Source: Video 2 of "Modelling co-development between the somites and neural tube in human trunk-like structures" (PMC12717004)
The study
The authors grow human pluripotent stem cells into 3D aggregates called human trunk-like structures (hTLS), which contain somites and a neural tube but no notochord, and use them to study how these tissues develop together and signal to each other.

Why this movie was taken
It is part of the basic description of the untreated model. The hTLS is made from a HES7::Achilles human iPS cell line, in which the fluorescent protein Achilles reports expression of HES7, a gene of the presomitic mesoderm. The structure is embedded in 10% Matrigel with retinal. Single panel: reporter signal in false colour over a grey transmitted-light image; the colour scale is not given, but cyan appears to be low and magenta, yellow and white progressively higher. Printed clock: hours after aggregation, 100 h to 115 h 45 min, 15 min per frame (the caption says 100-121 h). Scale bar 100 µm. The orientation of the structure is not labelled.

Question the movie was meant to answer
Where is HES7 reporter signal found in the structure, and how does it behave over time in relation to any segments?

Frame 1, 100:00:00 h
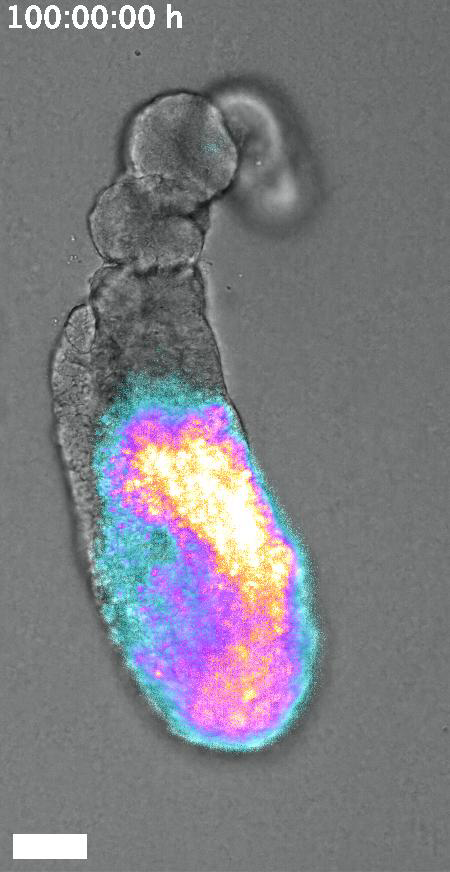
The hTLS lays out the trunk's segmentation machinery along one axis: presomitic mesoderm (PSM) at one end, the somites it produces at the other, and neural tissue alongside. In PSM cells, HES7 protein represses its own gene; the delay in this loop makes expression oscillate, with a period of about five hours in other human PSM cultures. Neighbouring cells oscillate with graded phase, so expression sweeps as waves from the posterior toward the anterior PSM, where cells leave the oscillatory state and form segments. The movie tests whether HES7 behaves this way here, without a notochord.

At 100 h the structure is already regionalised. HES7 reporter fills the broad, unsegmented end, presumably the posterior PSM and tailbud, and fades out below rounded blocks separated by clefts, probably somites, whose cells have essentially shut HES7 off. The tissue between the last clear cleft and the reporter's edge is also dark, so cells there seem to lose HES7 before a new boundary is visible. An unlabelled strip along one flank may be neural tissue.

Within the PSM, an intense oblique band lies near the anterior limit, with moderate signal at the tip and weaker signal between, mainly on one flank. This could be successive waves caught at different phases, but a fixed pattern or uneven tissue depth would look similar in one frame.

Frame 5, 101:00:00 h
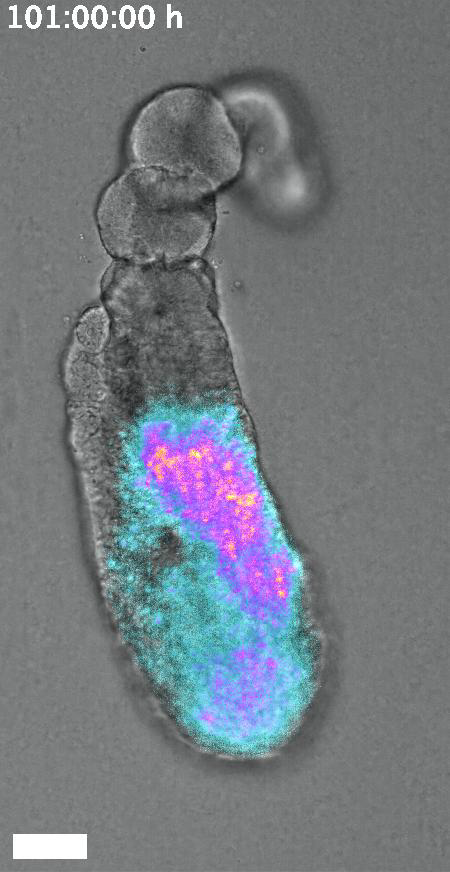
PSM cells are switching HES7 down together: over this hour reporter falls steadily across the whole PSM, from near-saturated to intermediate in the anterior band and from intermediate to low at the tip. This fits the declining phase of an oscillation, in which HES7 protein has shut off its own gene and existing message and reporter are being degraded faster than they are replaced. The drop is visible within a single hour, so the reporter must turn over quickly.

The anterior band stays brightest and barely moves, while the signal joining it to the tip thins out and a small patch beside it goes almost dark. Phase may therefore differ between regions, but no travelling wave is visible yet. Bleaching or focal drift could also dim everything; a later rise would argue against them.

The reporter's anterior edge now lies farther from the last cleft, partly because dimming pulls the visible edge back. In HES7-off tissue about 60 µm behind that cleft, a faint transverse line and a slight pinch of the flank are emerging, so cells there may be starting the next segment boundary.

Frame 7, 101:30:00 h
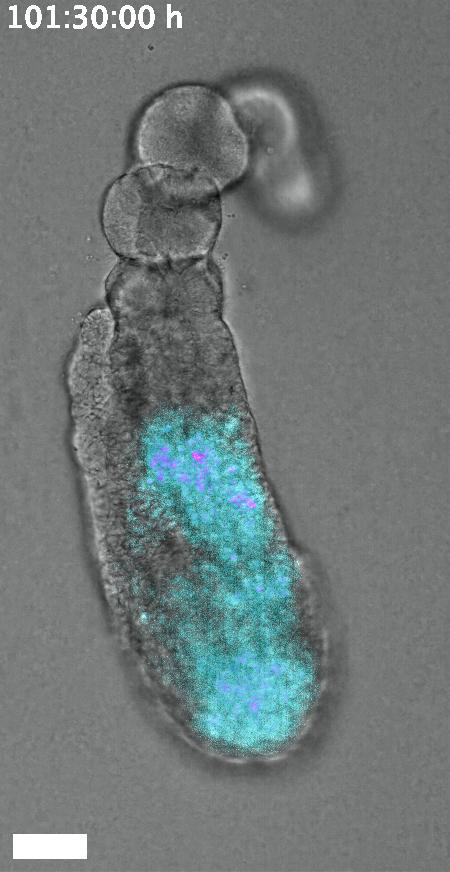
PSM cells in the anterior band keep clearing HES7 reporter, and the decline is no longer even along the axis. The band falls from high to mostly low within half an hour, while the tip, already lower, loses only a little, so the two ends are now nearly matched. Bleaching or focal drift affecting the whole structure evenly would not easily produce this, although a local tilt in focus still could. A likelier reading is that the tip is further through its cycle and nearing its trough, where weakening repression by HES7 would let transcription restart; no rise is visible yet.

Within the band, the posterior part loses its strong signal first, leaving a few bright clusters near the anterior limit. That order suits a wave finishing anteriorly, but the band fades largely in place, and its anterior cells may simply have started brighter. The dark region beside it spreads along the flank next to the unlabelled strip. Well anterior to the reporter, the incipient boundary behind the last cleft becomes a little clearer, with a distinct kink in the outer flank.

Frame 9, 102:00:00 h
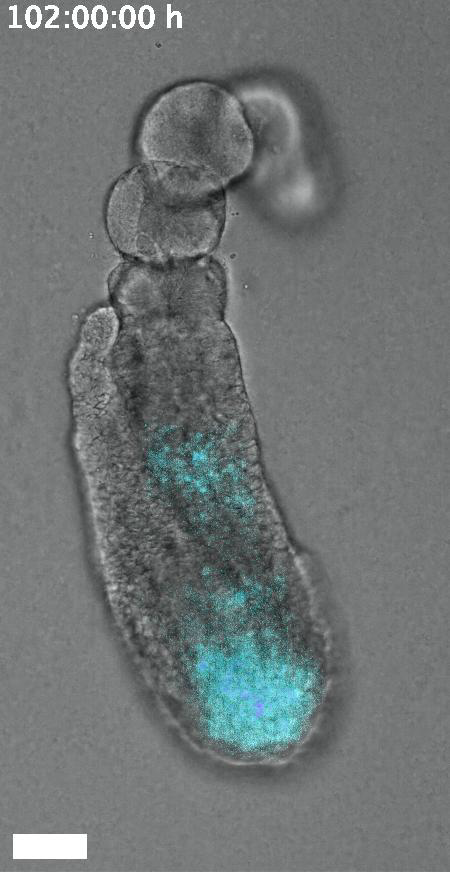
PSM cells at the two ends are now at different points of the cycle: the anterior and middle PSM finish clearing HES7 reporter, while the tip stops declining and holds a low-to-intermediate level. The tip has become the strongest region without clearly brightening, which makes bleaching or uniform focal drift a poor explanation for the anterior loss. Synthesis and decay are probably close to balanced in the tip, as expected near a trough, though tailbud cells may simply keep a higher baseline. So the "together" of the 101 h note described only that first hour.

The fall starts unevenly, opening a weak zone between the anterior band and the mid-PSM that becomes a nearly dark gap across the tissue. Scattered clusters remain on both sides, so neighbouring cells seem to differ in amplitude or timing of shutdown. The anterior remnant fades in place rather than advancing, while the boundary forming anterior to it, in tissue already free of reporter, extends as a faint line between kinks in the flanks. If the tip is restarting, its signal should rise next, then spread anteriorly.

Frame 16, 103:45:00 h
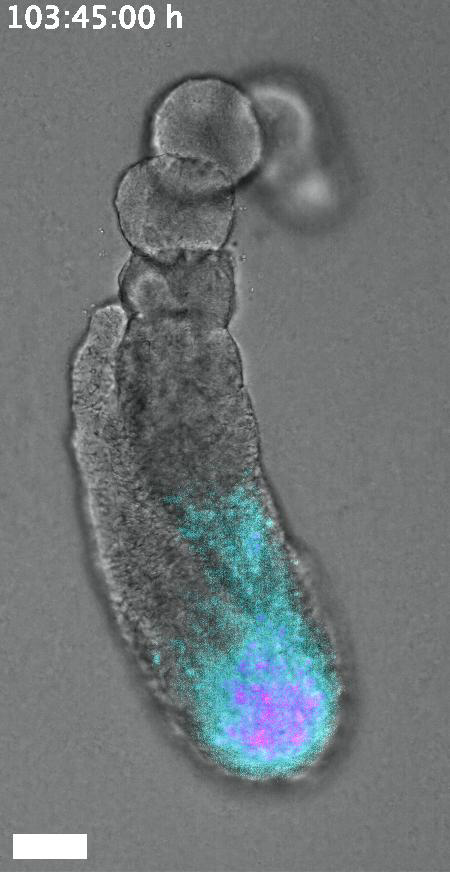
PSM cells have started a new HES7 cycle, beginning in the tip. Tip cells brighten steadily from about 102:15, while the anterior band vanishes by 102:30 and the mid-PSM keeps fading until about 102:30, so the posterior restarts while more anterior cells are still shutting down. This recovery rules out bleaching as the main cause of the earlier loss and supports the trough proposed at 102 h.

From about 103:15, cells along the flank away from the unlabelled strip switch on, and within half an hour signal reaches nearly 200 µm beyond the tip domain. Cells could not migrate that far so quickly. The tissue linking this stretch to the tip leads by 15-30 minutes, then the stretch lights up almost at once. This looks like a fast wave of phase, produced by cells restarting their own clocks with small delays rather than by a signal relayed between them.

Most of the old band's territory stays dark; its cells may have left the oscillatory state or may restart later. Anterior to it, a third rounded block is separating: a dark line now spans much of the tissue between notches in the flanks, in cells that have no reporter.

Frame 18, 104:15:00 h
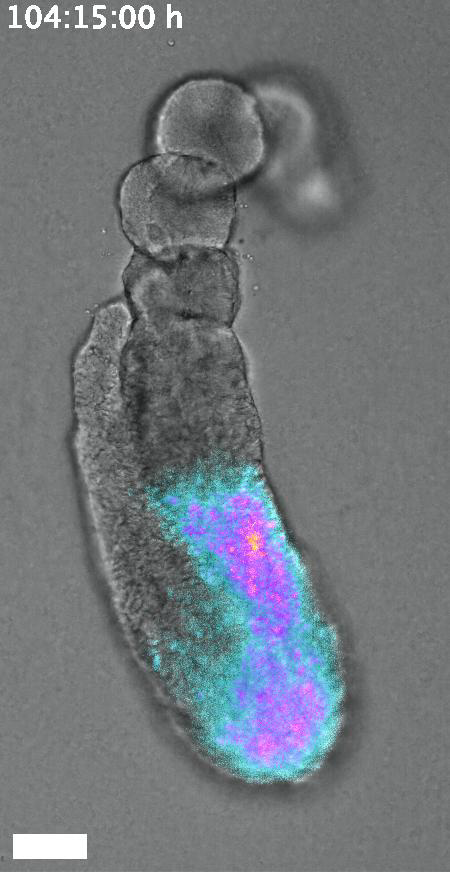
PSM cells near the anterior end of the reporter domain are now in the steep rising phase of HES7 expression, while tip cells have levelled off. In half an hour the anterior stretch climbs from low to the highest level in the structure, and the tip stays at intermediate-to-high, probably close to its peak about two hours after it began rising. The tip therefore leads, and the anterior follows later with a faster rise and larger amplitude; in other vertebrates, oscillations also strengthen toward the anterior PSM.

The tissue linking the two ends brightens alongside the anterior stretch, and the strongest focus builds up largely in place. This still fits phase-shifted local clocks better than a signal passed from cell to cell. The visible front gains only a few tens of micrometres, partly because dim cells become detectable. Anterior cells also switch on across toward the unlabelled strip, rebuilding an oblique band, but much of the strip-side flank stays dark.

The tissue directly ahead of the band remains unlabelled and unsegmented, while the boundary of the third block darkens into a line reaching the outer flank, so that segment is nearing separation.

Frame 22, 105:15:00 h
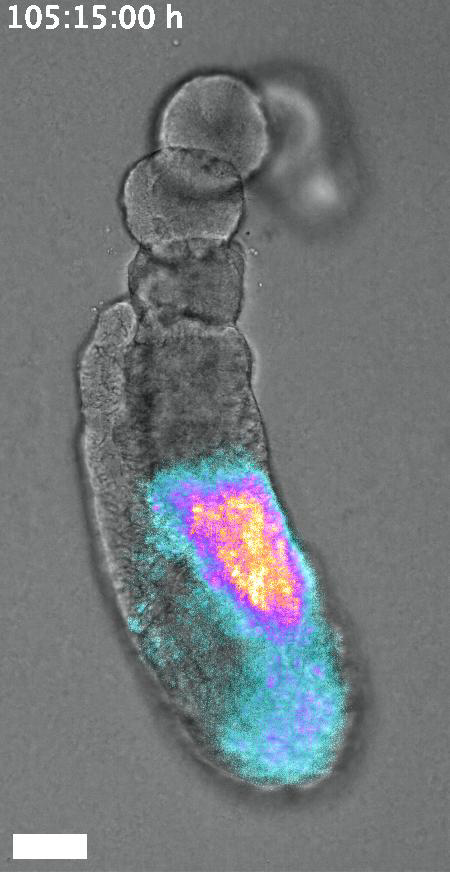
PSM cells in the anterior band complete their rise and reach a HES7 peak at about 105:00, while tip cells are already repressing the gene again. The band climbs from intermediate to near-saturated by 104:45, then levels off by 105:15. The tip meanwhile falls steadily from intermediate-to-high to low-to-intermediate, so it peaked roughly 45 minutes before the band. Opposite changes in one structure confirm a phase difference that bleaching or a uniform focus shift could not create.

This peak is lower than the level at 100:00, when the band was already starting to fall. The previous peak therefore came at or just before filming began, at least five hours earlier, consistent with the known human period.

Band cells rise almost as a block about 175 µm long, with the earliest focus in its anterior half. Along the whole PSM, however, the rise runs from tip through linking tissue to band in about an hour, a shallow phase wave. Tissue behind the band dims, sharpening its posterior edge, while its anterior limit holds. The cleft behind the third block now runs across the tissue with rounded edges, completing a boundary well anterior to the reporter.

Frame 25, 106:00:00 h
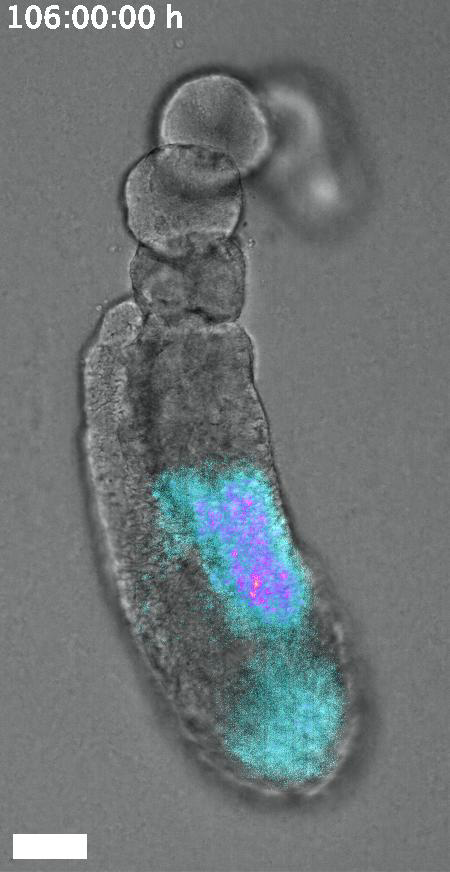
PSM cells in the anterior band have passed their HES7 peak and are clearing reporter quickly. The band drops from near-saturated to intermediate in 45 minutes, while the tip, already past its own peak, slips more gently to a low level. This resembles the state at about 101:15, so the shutdown, like the rise, repeats after about five hours. It probably again reflects delayed self-repression combined with rapid loss of message and reporter.

The fall is almost simultaneous along the PSM, although the rise ran from tip to band. Within the band, the last bright clusters sit posteriorly, unlike at 101:30; differences in amplitude or tissue depth could produce this, so shutdown gives no clear direction of travel.

Tissue linking band and tip thins to weak signal, separating the two domains. The band's anterior limit recedes slightly as dim cells fade, and no new cleft appears between it and the existing segments.

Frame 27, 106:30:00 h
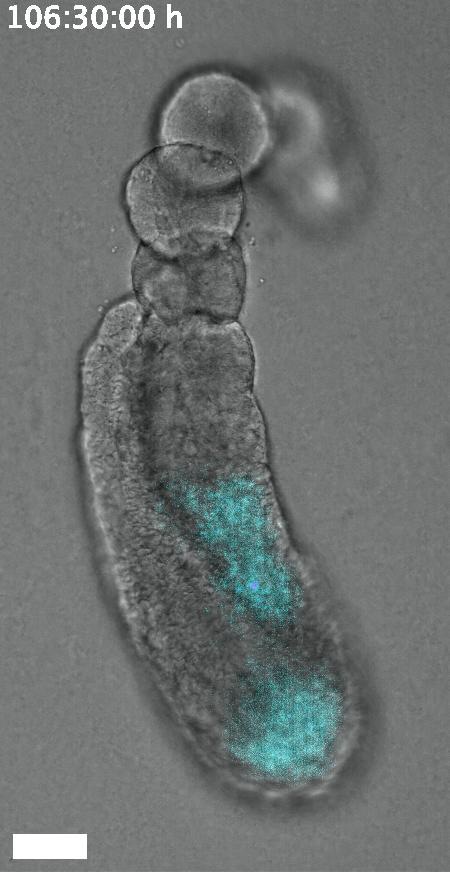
PSM cells in the anterior band continue to shut HES7 down, while tip cells decline more slowly, so the tip is again at least as bright as the band. The band falls from intermediate to low, with most of its brighter cells lost in the first 15 minutes. That speed probably reflects unstable message and reporter being cleared while the gene stays repressed. The crossover resembles the state between 101:30 and 102:00, about 4.75 hours earlier, so the phase relationship between the two ends seems to repeat as well. The tip has sunk below its 102:00 trough; deeper repression, bleaching or focus could explain this. If the period holds, it should restart at about 107:00.

Cells beside the unlabelled strip go dark first, narrowing the band, and its last bright cluster persists posteriorly, as at 106:00. The band's anterior limit recedes by about 20 µm, mostly through fading.

A shallow indentation becomes clearer on the opposite flank, roughly 90 µm behind the last cleft and well anterior to the reporter. It could be an early segment boundary, but no cleft crosses the tissue yet.

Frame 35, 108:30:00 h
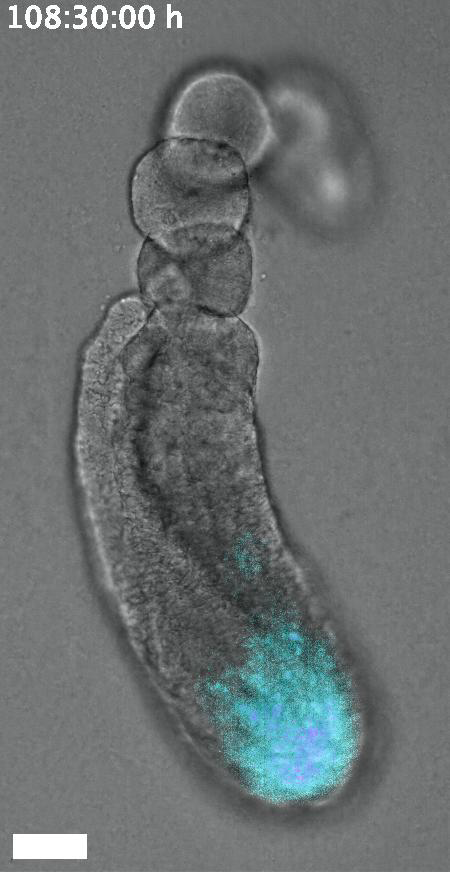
PSM cells begin the next HES7 cycle at the tip, the second restart seen here. The anterior band clears by about 107:00, most of it within 15 minutes, while the tip reaches its trough at 106:45-107:00. Tip cells then climb from about 107:15 to an intermediate level, five hours after the 102:15 restart and close to the predicted time. A few cells at the strip-side edge of the tip brighten ahead of their neighbours, so local synchrony is imperfect.

The reporter domain broadens anteriorly, and by 108:30 a small, separate group lights up inside the old band's territory, with mostly dark tissue between. This again favours local clocks restarting with different phases over a continuous relay. The group lies about 80 µm posterior to the band's limit at 106:30; if that front holds, the more anterior cells have probably left the oscillatory state.

A faint transverse line appears near the indentation noted at 106:30, strengthening the case for an emerging segment boundary in HES7-off tissue, though no full cleft is visible.

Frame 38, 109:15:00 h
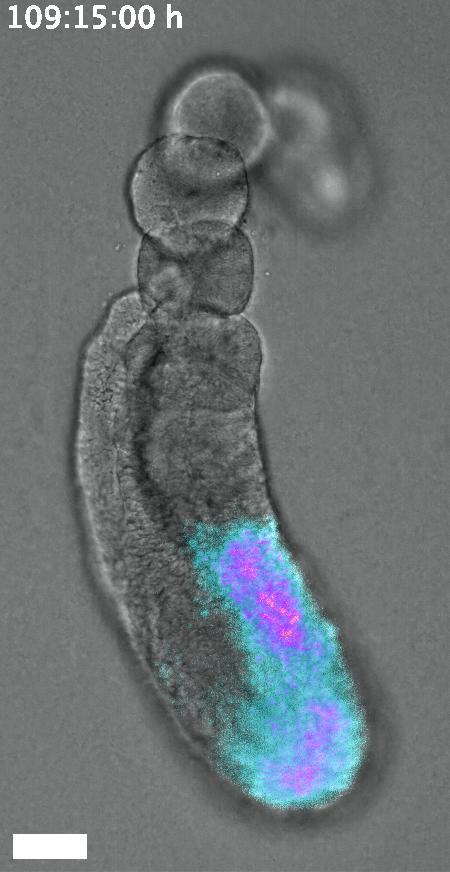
PSM cells near the anterior end enter the steep part of their HES7 rise, while tip cells climb slowly and begin to level off. The small anterior group joins the tip domain by 108:45, and by 109:15 an oblique band there is the brightest region. It was in the same state at 104:15, so the phase order repeats after about five hours.

Within the band, a posterior focus brightens in place and pulls ahead, although a few anterior cells lit early. The previous cycle favoured the anterior half, so order within the band is not fixed. Along the whole PSM, though, the rise again passes from the tip through linking tissue to the band, as a phase wave made by slightly offset local clocks would.

The reporter's anterior limit holds about 70 µm posterior to its 106:30 position, supporting retreat of the oscillating zone.

The transverse line sharpens across most of the tissue, outlining a probable new segment roughly 130 µm long. It lies about 150 µm anterior to the reporter, so this boundary becomes visible well after HES7 shuts off there.

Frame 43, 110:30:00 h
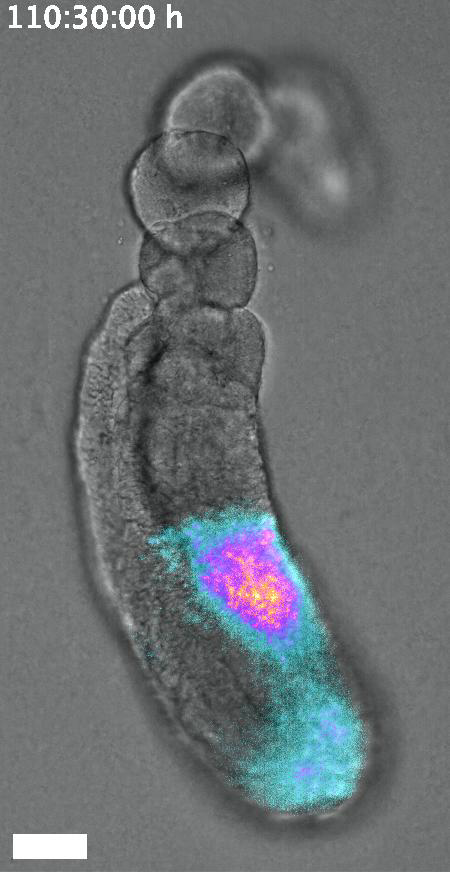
PSM cells in the anterior band complete their second recorded rise and peak at about 110:00, five hours after the 105:00 peak, while the tip is already shutting HES7 off. The band reaches a high level by 109:45, holds, then slips by 110:30; this peak is lower than that at 105:00. The tip stays on its plateau until about 109:45 and then falls to low-to-intermediate, so it again leads the band, by roughly half an hour.

The order within the band looks like a short forward wave. Its posterior focus brightens first, the anterior half fills in, and posterior cells and the tissue linking them to the tip then dim, shifting the centre of the signal about 25 µm anteriorly. Anterior cells also switch on weakly toward the unlabelled strip, perhaps because they start later.

The reporter's anterior limit advances only slightly and stays about 100 µm behind its position at the 105:00 peak. In HES7-off tissue the transverse line persists, and a second, oblique line now runs inward from the same flank indentation. It may bound another segment or be the same cleft at a different depth.

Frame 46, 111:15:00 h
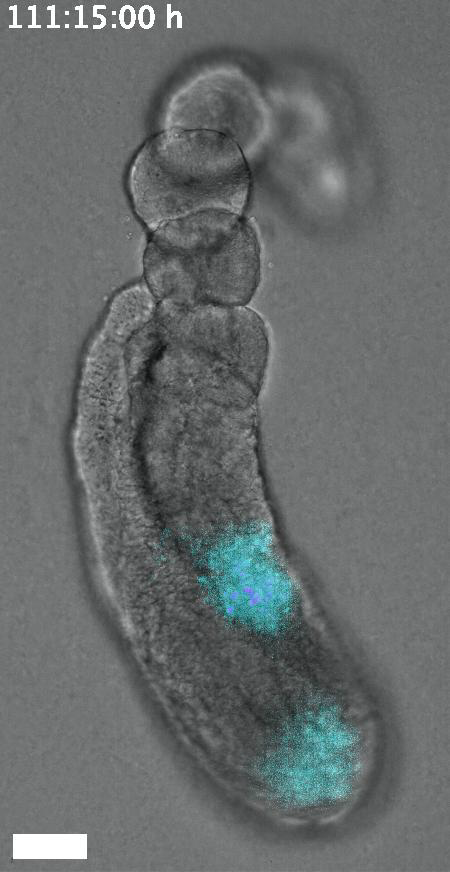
PSM cells in the anterior band shut HES7 down for the third time in this movie, about five hours after the previous fall. The band drops from high to low in 45 minutes. The tip also keeps falling, losing nearly half its signal to reach a level below its 107:00 trough, and the two ends again come close together. Tissue linking them goes dark, leaving two separate domains. The lower trough could mean stronger repression or a waning clock, but bleaching or a deeper tip would look alike.

The band fades largely in place, its last bright clusters lying centrally and posteriorly, as at 106:00. Direction is therefore visible in the rise but not in the shutdown. The weak cells toward the unlabelled strip fade along with the band; they are probably low-amplitude oscillators rather than late starters, as I suggested earlier. The reporter's anterior limit recedes by a few tens of micrometres, mostly through fading.

Far anterior to this, in HES7-off tissue, the oblique line sharpens as a curve from the flank indentation to the groove beside the unlabelled strip, almost across the somitic tissue, while the transverse line behind it weakens. Cells are probably separating along at least one of these boundaries.

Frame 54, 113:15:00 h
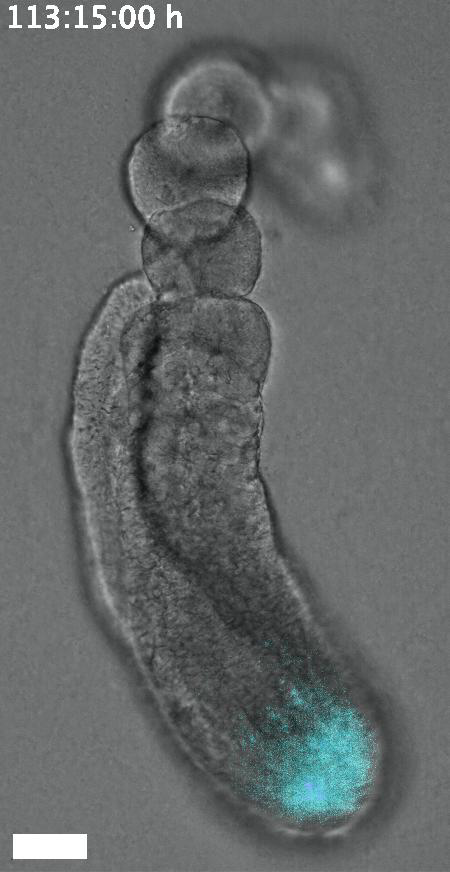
PSM cells start a third recorded HES7 cycle at the tip. The anterior band clears by 112:00, while the tip reaches its trough, the lowest so far, at about 112:00. Tip cells then brighten from about 112:15-112:30, five hours after the 107:15 restart, so the posterior clock keeps its period. By 113:15 the brightest cells lie at the extreme posterior end, and scattered cells up to roughly 80 µm in front of the main domain have just switched on. This posterior-to-anterior order is what a phase wave produced by graded local clocks would give. The former band's territory is still dark, probably because its cells restart later, if at all.

Meanwhile, HES7-off tissue segments further. The transverse line thickens into a dark band across the somitic tissue, behind the oblique line, and a second flank notch appears about 110 µm posterior to the first, outlining another probable segment. This second notch lies near the reporter's 106:30 limit, perhaps reflecting a boundary set where oscillations stopped a cycle earlier, though tissue movement makes that match approximate.

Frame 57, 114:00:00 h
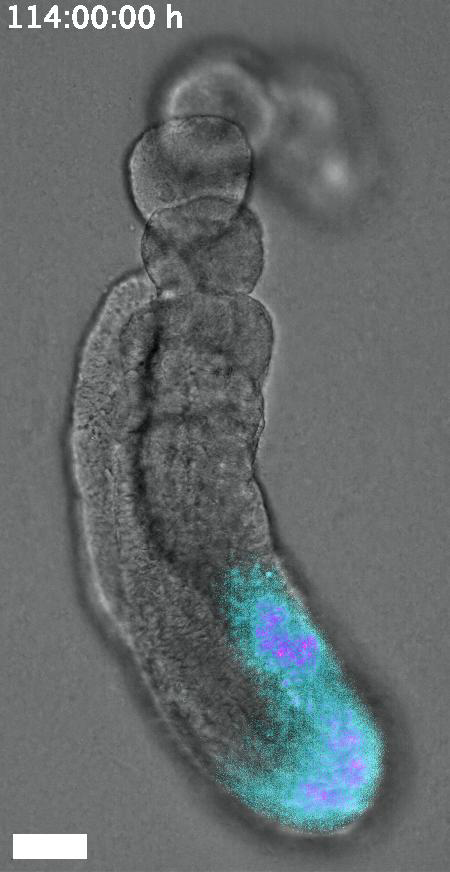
PSM cells near the anterior end enter the steep part of their HES7 rise for the third time, roughly five hours after the same stage at 104:15 and 109:15. A group about 200 µm in front of the posterior end lights up by 113:30, gains a few brighter cells by 113:45 and has the strongest reporter in the structure by 114:00, while the tip rises more slowly to an intermediate level. The tissue linking them stays dimmer than either but switches on no later than the group, and cells farther anterior follow. The order is therefore still posterior to anterior, with low amplitude in the middle. In other vertebrates such waves come from cells cycling with graded delays (PMC8048467).

The visible front advances just over 100 µm in the last half hour, too fast for cell migration, while the focus strengthens largely in place. The front still lies more than 100 µm behind the second notch, consistent with anterior cells having left the oscillatory state.

In HES7-off tissue, the transverse boundary first outlined at 109:15 is now a dark line across most of the somitic tissue, so segment separation is probably progressing, though a slight focus change could sharpen it.

